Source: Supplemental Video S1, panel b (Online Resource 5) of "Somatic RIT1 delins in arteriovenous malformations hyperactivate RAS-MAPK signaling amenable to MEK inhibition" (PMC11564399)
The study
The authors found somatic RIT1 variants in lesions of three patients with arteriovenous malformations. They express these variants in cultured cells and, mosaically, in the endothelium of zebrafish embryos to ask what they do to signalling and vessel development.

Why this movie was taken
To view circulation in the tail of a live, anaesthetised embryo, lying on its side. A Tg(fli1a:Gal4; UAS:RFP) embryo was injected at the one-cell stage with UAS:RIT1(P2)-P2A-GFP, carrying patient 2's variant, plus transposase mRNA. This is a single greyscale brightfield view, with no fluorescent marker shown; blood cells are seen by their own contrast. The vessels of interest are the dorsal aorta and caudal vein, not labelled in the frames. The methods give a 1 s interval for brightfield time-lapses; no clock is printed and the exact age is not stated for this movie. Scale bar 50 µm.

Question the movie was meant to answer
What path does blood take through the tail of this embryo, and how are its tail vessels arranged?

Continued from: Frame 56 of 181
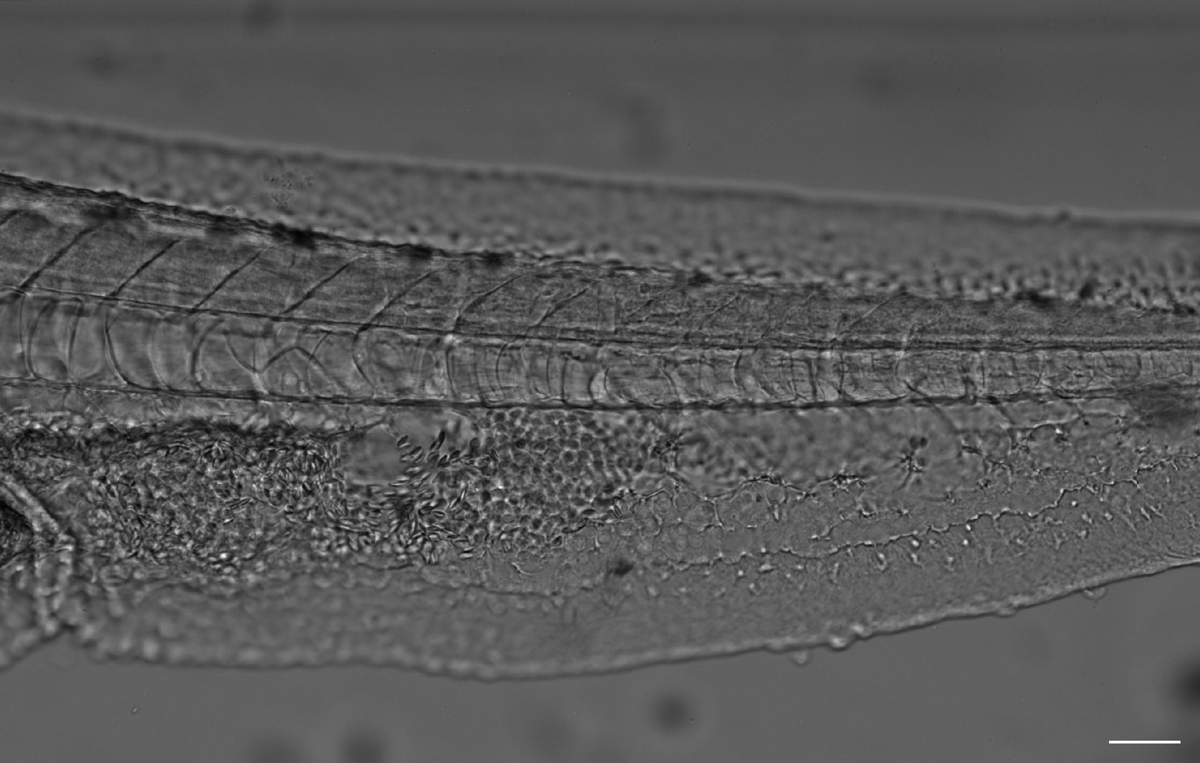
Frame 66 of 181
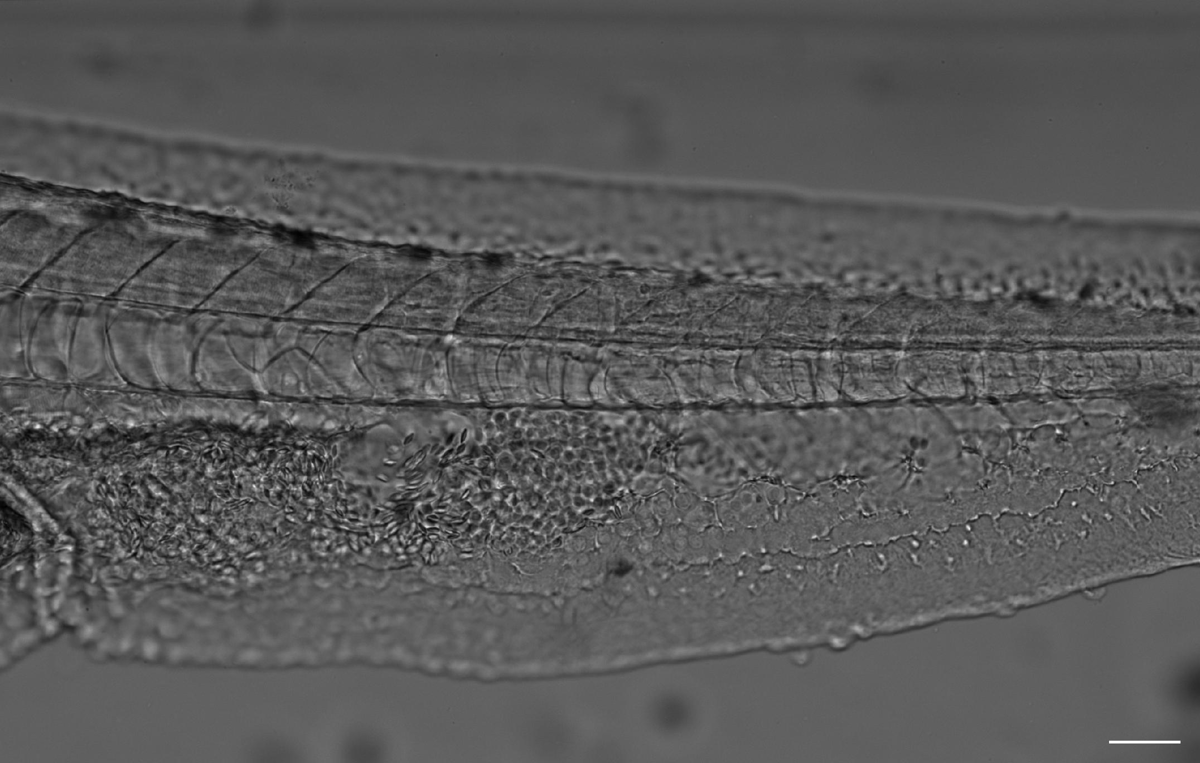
Blood is still passing through the opening and turning ventrally in uneven packets. Erythrocytes first lie right at the strand's tip, then hang steeply beneath it above a stack of cells. Two frames later a loose scatter of mixed tilts crosses the pocket. A lone cell then appears off the tip, and by now a sparse oblique chain has re-formed. The flow is probably pulsatile, with uneven cell spacing changing what each pulse delivers.

An out-of-focus erythrocyte again appears in the band above the strand, as expected if that band is the aorta feeding the opening.

In the far intersegmental vessel, another erythrocyte has entered from the pool and is also creeping dorsally, a little more slowly with each frame. The vessel is therefore still open to a trickle, but it no longer carries a stream. The nearer vessel continues to take cells from the tailward side of the pocket. The sheltered headward part of the pocket stays clear and the spoke-like convergence point remains fixed. This persistent arrangement favours a proximal shunt with a small dorsal side branch.

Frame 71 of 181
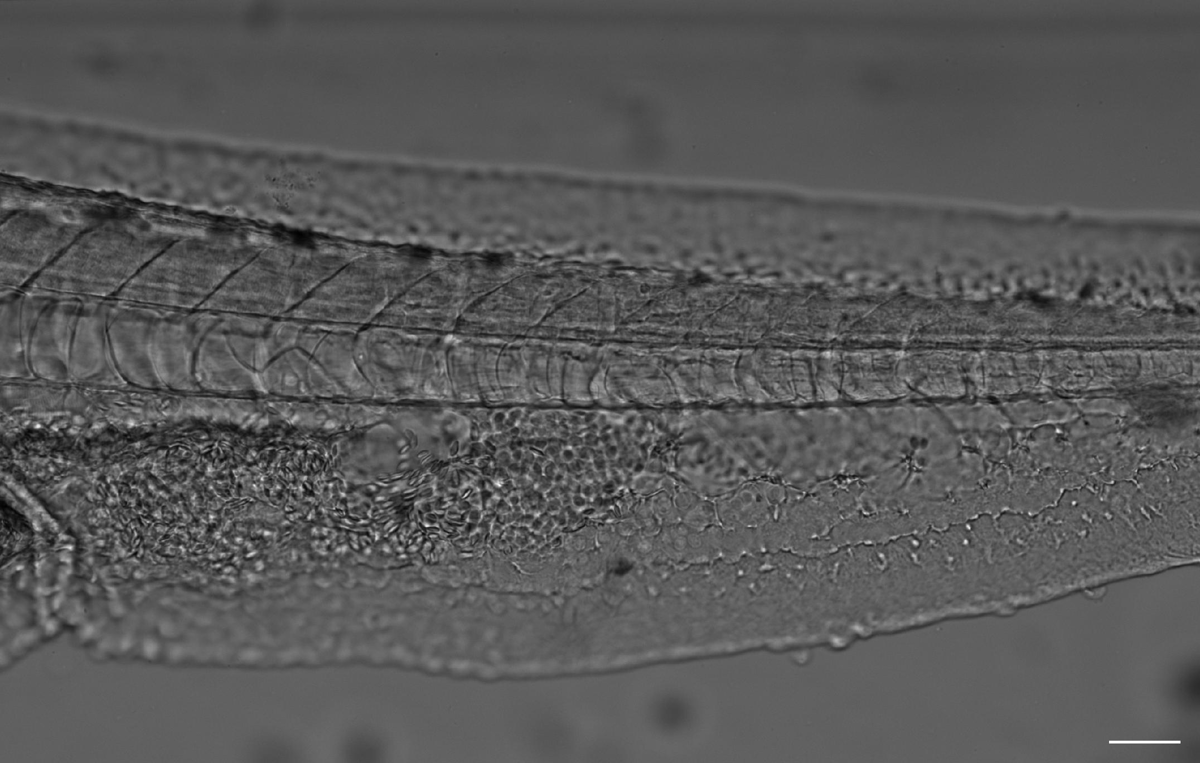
A new outlet from the aorta is opening. Erythrocytes now rise into an intersegmental vessel about 90 µm headward of the strand's tip, where none had passed before, and the slender cells seen in the band beneath the notochord at that level lie at its mouth. Cells in the band there are good evidence that it is a perfused aorta and the strand its floor. Blood is therefore beginning to leave before it reaches the opening, as might happen when pressure rises upstream or a narrow vessel clears; the movie cannot tell which.

At the opening, erythrocytes first curve down from the tip, then lie nearly along the body axis in mid-pocket and next form a taller column. One then hangs steeply above a lower group, and now a loose, steeper chain returns, as variable packets in a pulsed stream would.

The headward pocket stays clear. Tailward, the nearer intersegmental vessel still carries cells while the far one holds only creeping ones. No stream runs beyond the pool toward the tail tip, so the proximal shunt remains likely.

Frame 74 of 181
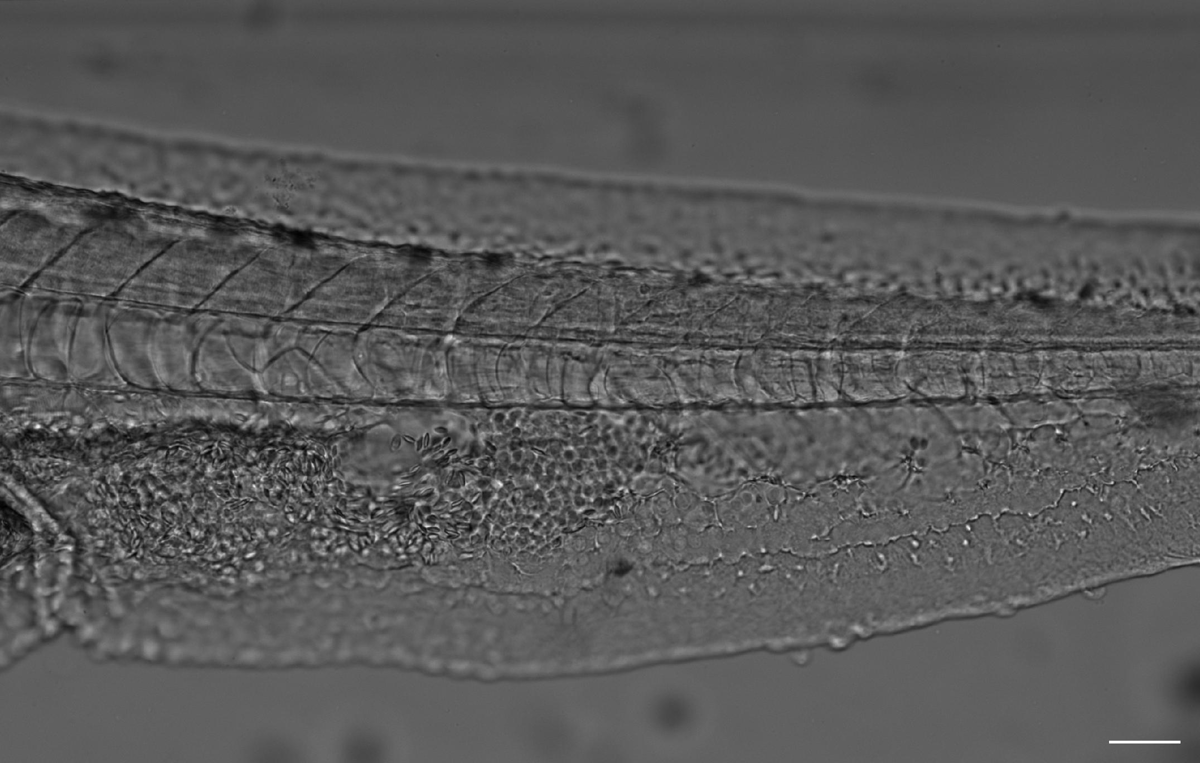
Blood is still passing through the opening, and the erythrocytes there are probably tumbling in three dimensions as they leave the aorta and turn. A steep group appears just below the strand's tip, then one cell lies off the tip, tilted tailward and ventrally, above a stack closer to the body axis. Now a spaced row of steep cells extends tailward from near the tip. The headward-most cell in this row shows a broader oval outline than its edge-on neighbours, which modestly supports my reading of the rounder cells in the tailward pool as erythrocytes seen face-on.

Erythrocytes crowd the aorta at the mouth of the newly perfused intersegmental vessel headward of the opening, and another is seen partway up it. Arterial blood therefore now divides between this vessel and the opening. The nearer vessel tailward of the opening still carries cells, the far one barely moves, and no stream runs beyond the pool toward the tail tip. The proximal shunt remains the best reading, within a network whose side branches are changing.

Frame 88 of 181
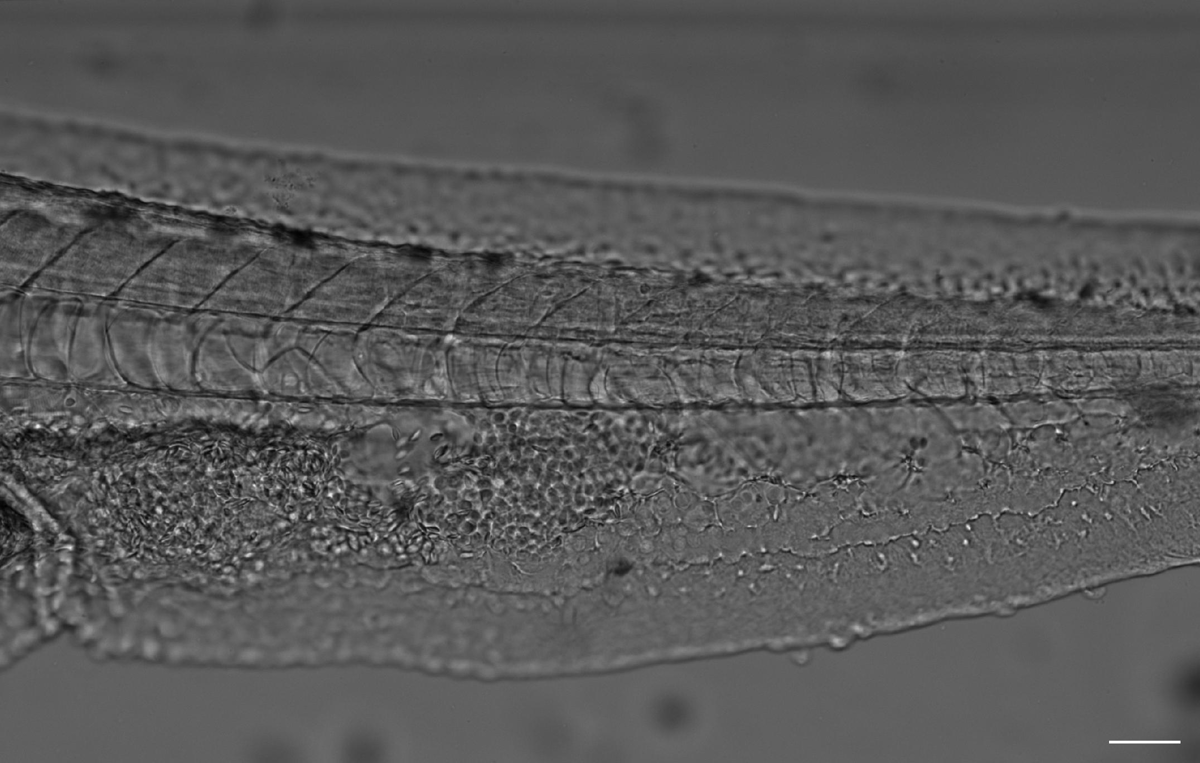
Blood is still entering through the opening and turning ventrally, but in the last few frames erythrocytes around the bend have become sparser. Groups of slender cells cross the pocket through most of this interval; only at its end do fewer hang below the strand's tip, leaving more open lumen. A gap in the arriving blood would do this, and so short a dip is no sign of lasting decline.

The convergence point shows as a compact, dark knot that stays put while its neighbours move. It may be cells adhering to one another or to a tissue post, or a small clot. On its tailward side, many edge-on cells have given way to rounder profiles that now only rock together with each pulse. Erythrocytes there have probably turned face-on or packed in from the pool as shear dropped; the notochord stays equally sharp, so a change of focus is unlikely.

In the far intersegmental vessel the last erythrocytes are creeping to a halt, while the one headward of the opening and the nearer tailward one carry cells. Blood is thus being routed less through the tailward pool, with nothing seen beyond it.

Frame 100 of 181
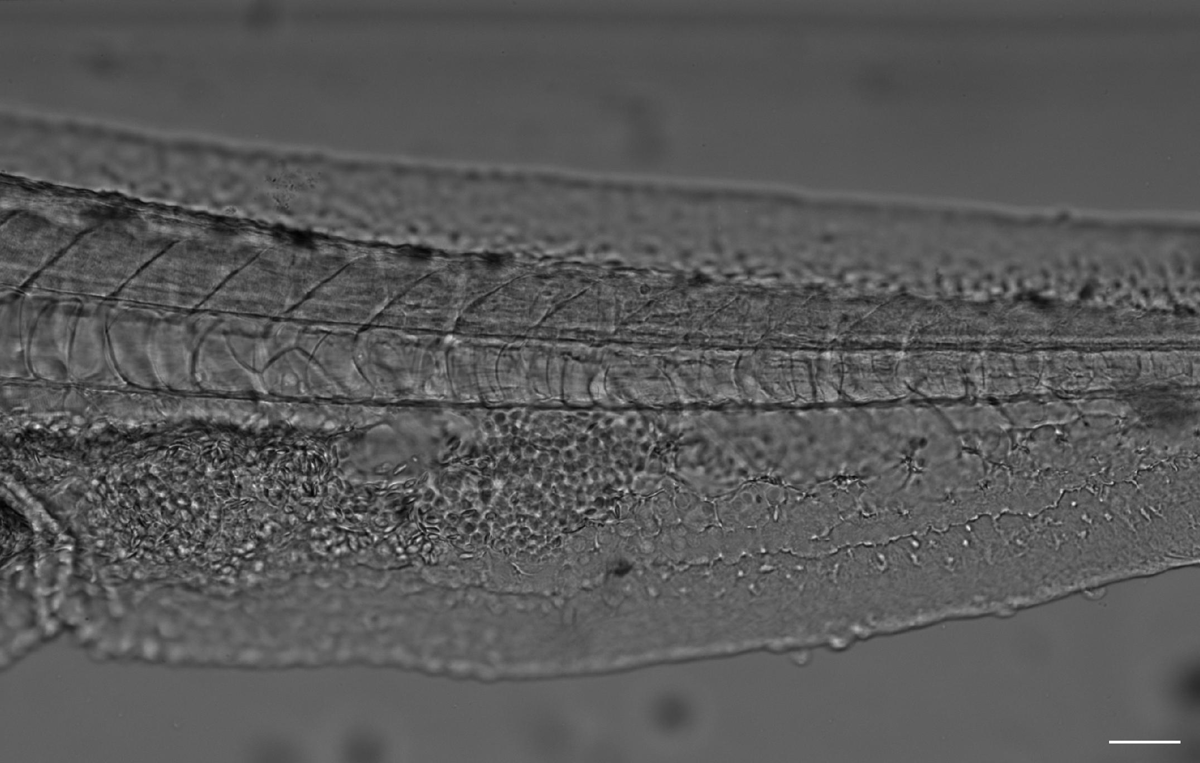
The stream on the tailward side of the bend dies away late in this interval, while blood already in the bend drains ventrally. Slender cells first form a chain from near the strand's tip, then a tall column of roughly parallel cells. Next, the upper pocket clears and a few cells remain low down. By now they lie along its ventral margin, some beneath the headward half. Few enough cells are left that the same ones can be followed over these last frames, moving ventrally and then headward, which makes the U-turn more than an inference. The moving cells that had run tailward from the opening, toward the nearer intersegmental vessel, have almost gone.

The aortic band near the opening holds few erythrocytes just as the bend empties, although a cluster stands at the mouth of the headward intersegmental vessel. A gap between cells in the arriving blood, or their diversion into that vessel, could explain the lull; plasma may still be flowing.

The dark knot persists, and the tailward pool now only rocks in place. No erythrocyte is seen beyond it.

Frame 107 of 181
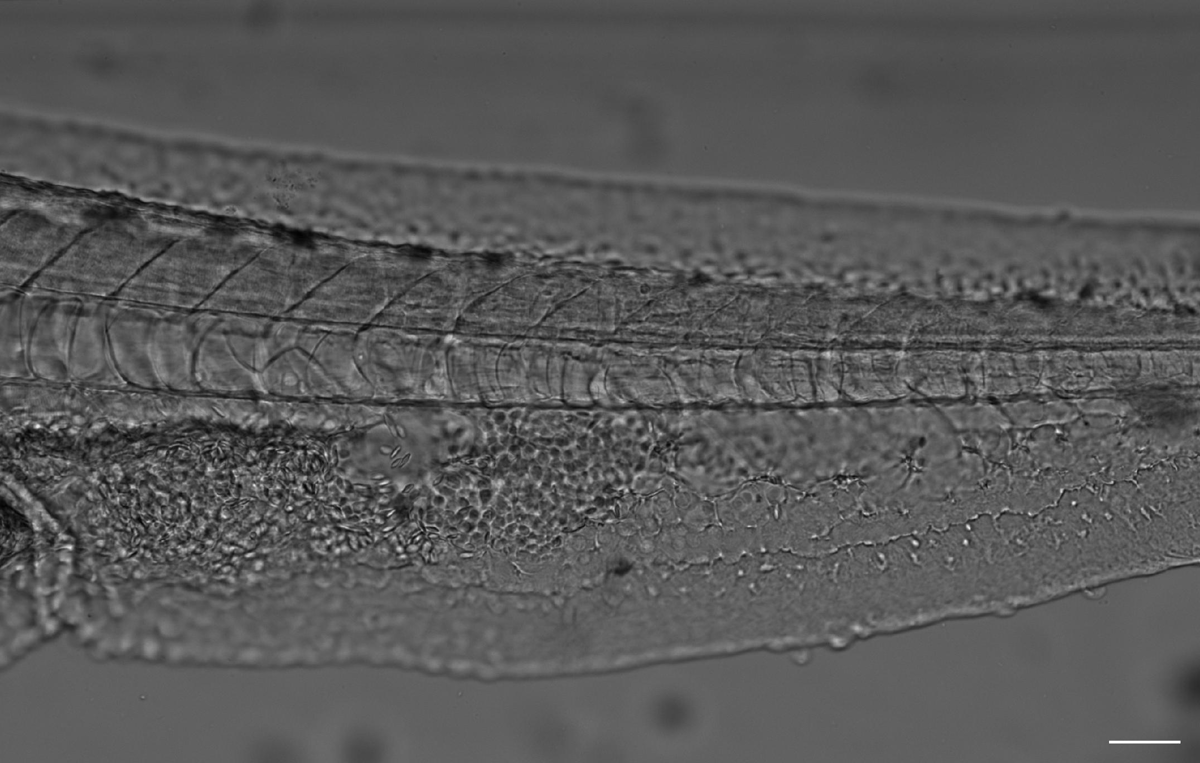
Delivery of erythrocytes through the opening has resumed after a lull of only a second or two, and the cells can now be followed individually. Three tilted cells appear together in mid-pocket, keep their arrangement into the next frame, then step ventrally as a new cell comes in from the strand's tip. The next pair of frames repeats this: the group holds still, or slips slightly back, and then advances by some 15-20 µm with fresh cells behind it. Blood therefore moves from the aortic opening down around the bend in stop-and-go steps, one about every two frames. If the frames are a second apart, the heart would be beating unusually slowly, perhaps under anaesthesia; a faster beat sampled stroboscopically, or a shorter interval, is also possible.

Cells that reach the pocket's ventral margin lie along it and pass beneath its headward half, toward the venous return.

Slender cells are again present in the band headward of the tip, linking aortic supply to the bend. The dark knot stays in place and the packed pool rocks with each pulse without flowing, so the short artery-to-vein route is now directly supported.

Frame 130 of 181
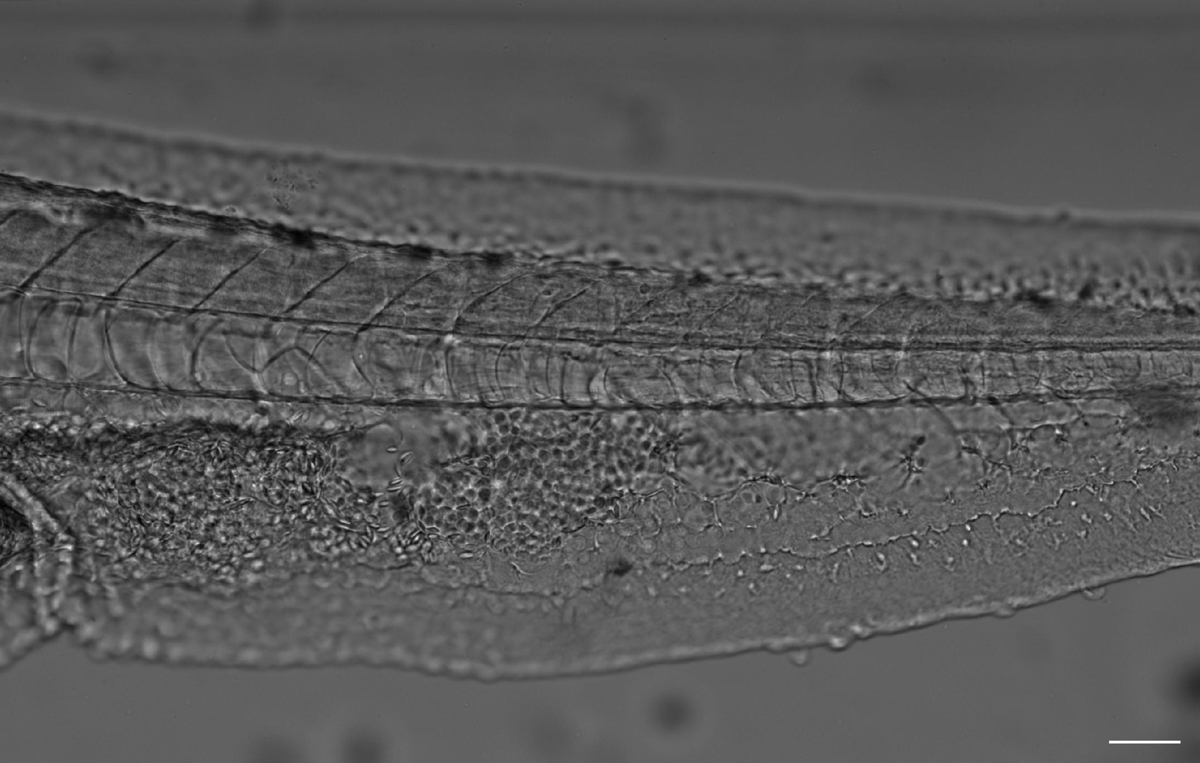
Erythrocytes are still being delivered through the opening and turned ventrally, fewer than before the lull, while the route tailward closes further. Groups of cells curve down from the strand's tip, hold for a frame, step ventrally and then stream headward in a thin chain beneath the pocket. Single cells recur in the aortic band headward of the tip at much their earlier frequency, so the sparser bend does not simply mean that arterial blood is running out of cells.

One last erythrocyte enters the intersegmental vessel just tailward of the opening and creeps dorsally, more slowly than cells did before, with none behind it. Both vessels served from the tailward side have thus lost their streams, whereas the one headward of the opening stays busy. Losing these outlets would leave only the ventral turn for blood that reaches the opening.

Between pocket and tailward pool, the rounder, packed profiles reach close to the dark knot and merely rock to and fro by about 2 µm. Low shear there probably keeps them settled. No erythrocyte stream emerges beyond the pool, and the proximal shunt is well supported.

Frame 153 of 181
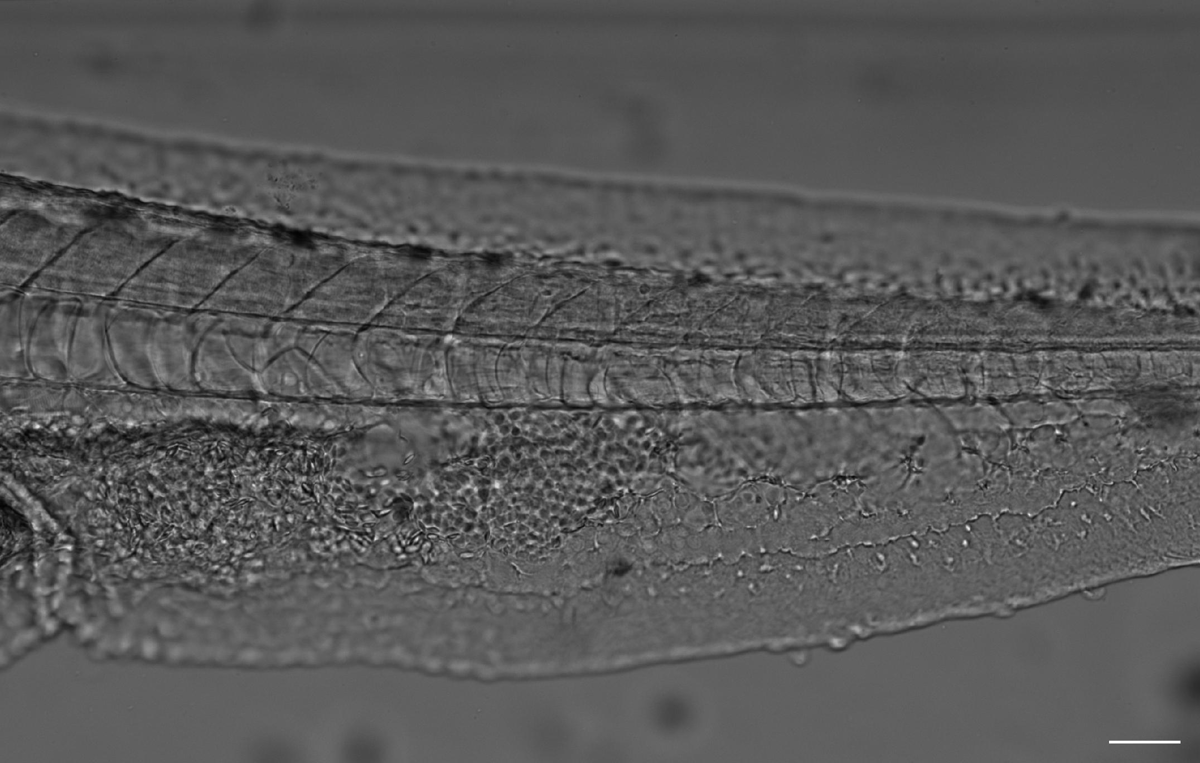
Erythrocytes still leave the aorta through the opening and turn ventrally, a few at a time. Several can be followed one by one: a cell on the tailward side of the bend moves steadily ventrally, about 4 µm per frame over five frames, while others step down from the strand's tip and pass beneath the pocket. The supply is therefore sparse but not stopped, and its direction is plain. The venous channel headward of the bend keeps moving toward the trunk.

With so little blood in the way, a faint curved line is seen to continue from the strand's tip down the headward side of the passing cells. It does not move, and no erythrocyte crosses it, so it is probably a thin endothelial wall. I therefore leaned too far toward calling the cell-free headward part an open eddy; a pillar of tissue or a separate, walled space fits better.

The dark knot stays fixed and the tailward pool packed, rocking with the pulse. No cells climb the intersegmental vessel just tailward of the opening once the last one has left, though two stray erythrocytes drift toward its mouth.

